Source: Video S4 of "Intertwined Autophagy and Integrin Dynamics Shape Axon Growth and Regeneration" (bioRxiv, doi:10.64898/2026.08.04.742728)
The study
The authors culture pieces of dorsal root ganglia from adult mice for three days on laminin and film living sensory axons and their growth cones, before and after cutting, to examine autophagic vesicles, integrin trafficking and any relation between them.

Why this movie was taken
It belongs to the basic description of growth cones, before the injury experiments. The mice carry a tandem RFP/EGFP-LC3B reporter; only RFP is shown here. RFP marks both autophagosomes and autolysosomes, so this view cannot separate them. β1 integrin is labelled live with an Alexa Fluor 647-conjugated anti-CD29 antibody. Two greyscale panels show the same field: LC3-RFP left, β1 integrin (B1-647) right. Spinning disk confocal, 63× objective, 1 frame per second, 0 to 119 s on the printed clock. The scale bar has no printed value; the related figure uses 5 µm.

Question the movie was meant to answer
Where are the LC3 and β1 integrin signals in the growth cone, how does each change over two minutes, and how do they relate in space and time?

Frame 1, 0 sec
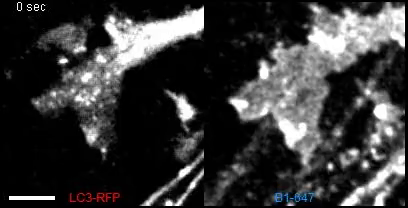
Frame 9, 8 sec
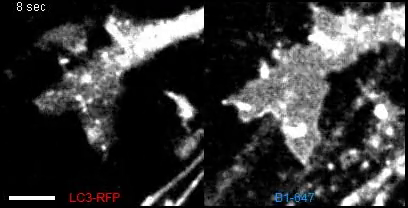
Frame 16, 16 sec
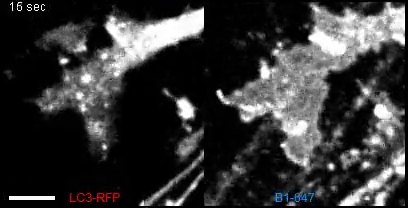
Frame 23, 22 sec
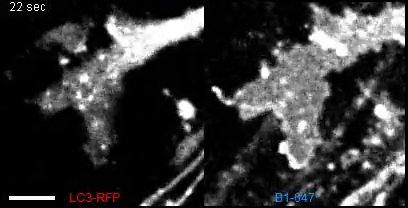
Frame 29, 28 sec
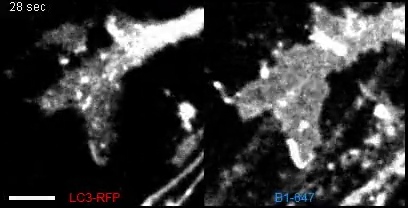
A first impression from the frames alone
A β1-rich marginal fold condenses into one round, long-lived integrin body that moves toward the centre, a possible macropinocytosis-like retrieval event. Seen: the large β1 patch shortens to a bar (about 8-16 s), narrows to a small body (17-24 s) and is a compact round spot by about 34 s. It then moves in steps, pauses, reverses, and ends nearer the central domain. No LC3 punctum clearly travels with it. At about 109-112 s there is a weak hint of a darker centre, which saturation or compression could create. Known: ruffles can close into macropinosomes, and growth cones retrieve membrane in bulk. Inference: the sequence fits surface integrin being gathered in a collapsing ruffle and internalised into one large carrier that stays LC3-negative for over a minute. The notes treat the patch and the later spot mostly as separate items. Continuous identity is weakest at 60-66 s, when a second spot meets it.

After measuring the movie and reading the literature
Integrin spot predates the patch that fades beside it
In one growth cone, the round integrin spot said to form from a collapsing membrane fold can already be seen as a separate bead in the first seconds, and it shows no measurable growth while the patch beside it fades.

The tests that would settle this cannot be run on the movie: unsaturated β1 intensity, a surface quencher, a fluid dye, z-stacks and frames before 0 s. What follows concerns one event in one growth cone.

The first reader saw a large β1-integrin patch shrink to a bar, then to one round body that moved inward, and proposed a ruffle closing into a macropinosome-like carrier. Both objects are real. The patch fades from about 35,000 grey units of excess β1 to about 8,000 in 25 s. The body is linked through 120 of 120 frames and ends about 2 µm from its start after a still period, steps and a reversal.

But the body is already there. In frames 2-4 it is a bead at the patch's upper right corner, with a dip between them. As its own region it covers 47-50 pixels in frames 3-4 and a median of 48.5 after the patch has gone, and it lies within 3 pixels of its starting place at frame 43. The reader's refuting condition is met at 1-3 s; at 0 s, in a smoother frame, the bead is a joined lobe. In frames 5-18 the two overlap, so identity there is inferred, and the fading remnant looks like a bar narrowing into a spot.

Some results pull the other way. With a local background, spot signal rises about 40% as the patch leaves; the ring then contains patch, and with a cytoplasm background no rise appears. Saturation allows a small transfer. At lower right, a rim patch at frames 92-99 is followed by a round body that looks larger than the spots seen there before (by eye), so condensation there stays open. Two other bars lose their bright signal, 2 of 2, although a faint residual spot is not excluded in either.

Long-lived β1 bodies occur from frame 1 in Video S2 and, by eye, in S3 and S11; sampled frames of these three movies showed no patch turning into a body. LC3 overlaps the body briefly at about 20-24 and 42-47 s.

The simplest account is a pre-existing β1 vesicle or surface cluster beside a dissolving patch. Which of the two it is, and where the patch's integrin goes, is untested. The authors already report LC3-negative β1 vesicles, dissipating patches and apparent incorporation of integrin into vesicles in this movie; Fig. 1D shows the body uncommented. Growth-cone ridges that yield small vesicles, and stationary 0.5-1.25 µm vacuoles, are in print, as is integrin uptake by macropinocytosis in other cells. As a discovery claim it should be dropped.

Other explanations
1. The body was pinched from the patch before 0 s, or takes a minor share of it at f5-24 (about 15%). For: contact, tail joined to the body. Against: no area gain. Pre-recording origin cannot be tested.
2. The patch condenses wholesale into one macropinosome-like body, as claimed (about 5%). Against: body separate at f2-4, constant size, no measurable lumen.
3. Patch and body are otherwise related or the tracking identity is wrong across f5-18 (about 5%).
Independent of these: the body may be a surface cluster rather than a vesicle (about 25%), perhaps favoured by the bivalent, integrin-blocking antibody (blocking). Later steps and a reversal speak against, not decisively.
Pure compression or noise artefact: <2%; linked for 120 frames.

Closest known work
Nearest: 10.64898/2026.08.04.742728 (opened, passages), same movie: LC3-negative β1 vesicles and suggested patch/wave-to-vesicle incorporation; does not follow this body.
PMC3337222 (opened, passages): growth-cone margin ridges become dye-rich ruffles and give many small vesicles within seconds; vacuoles of 0.5-1.25 µm with a lumen, mostly stationary in the central domain. Same: transient margin ridge, similar-sized body. Differs: lipid dye, many small vesicles.
PMC8236918 (opened, passages): CYRI-A, macropinosomes and α5β1 uptake, non-neuronal.
PMC3283487 (opened, passages): β1 adhesions in growth cones; cites endocytic removal of surface β1 by MAG.
PMC10565356 (opened, passages): Netrin-1-induced macropinocytosis in growth cones; no β1 test in passages returned.
Left as new: nothing established; only an untested possibility that a fold seeds one large carrier.

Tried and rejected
Condensation of patch into spot: rejected by the separate bead at f2-4 and constant area. Lumen: none in 120 frames, weak test. LC3 companion throughout: only transient overlap. Lasting fusion at f60-70: area gain not kept. Lower-right body as a second example: left open, continuity lost about f95-99. First persistence tracker missed the known spot because its threshold was too high; with fixed thresholds it is recovered 120/120. Not possible here: raw unsaturated intensity, surface quench, fluid-phase dye, Rab5/Rab34, z-stack, frames before 0 s.

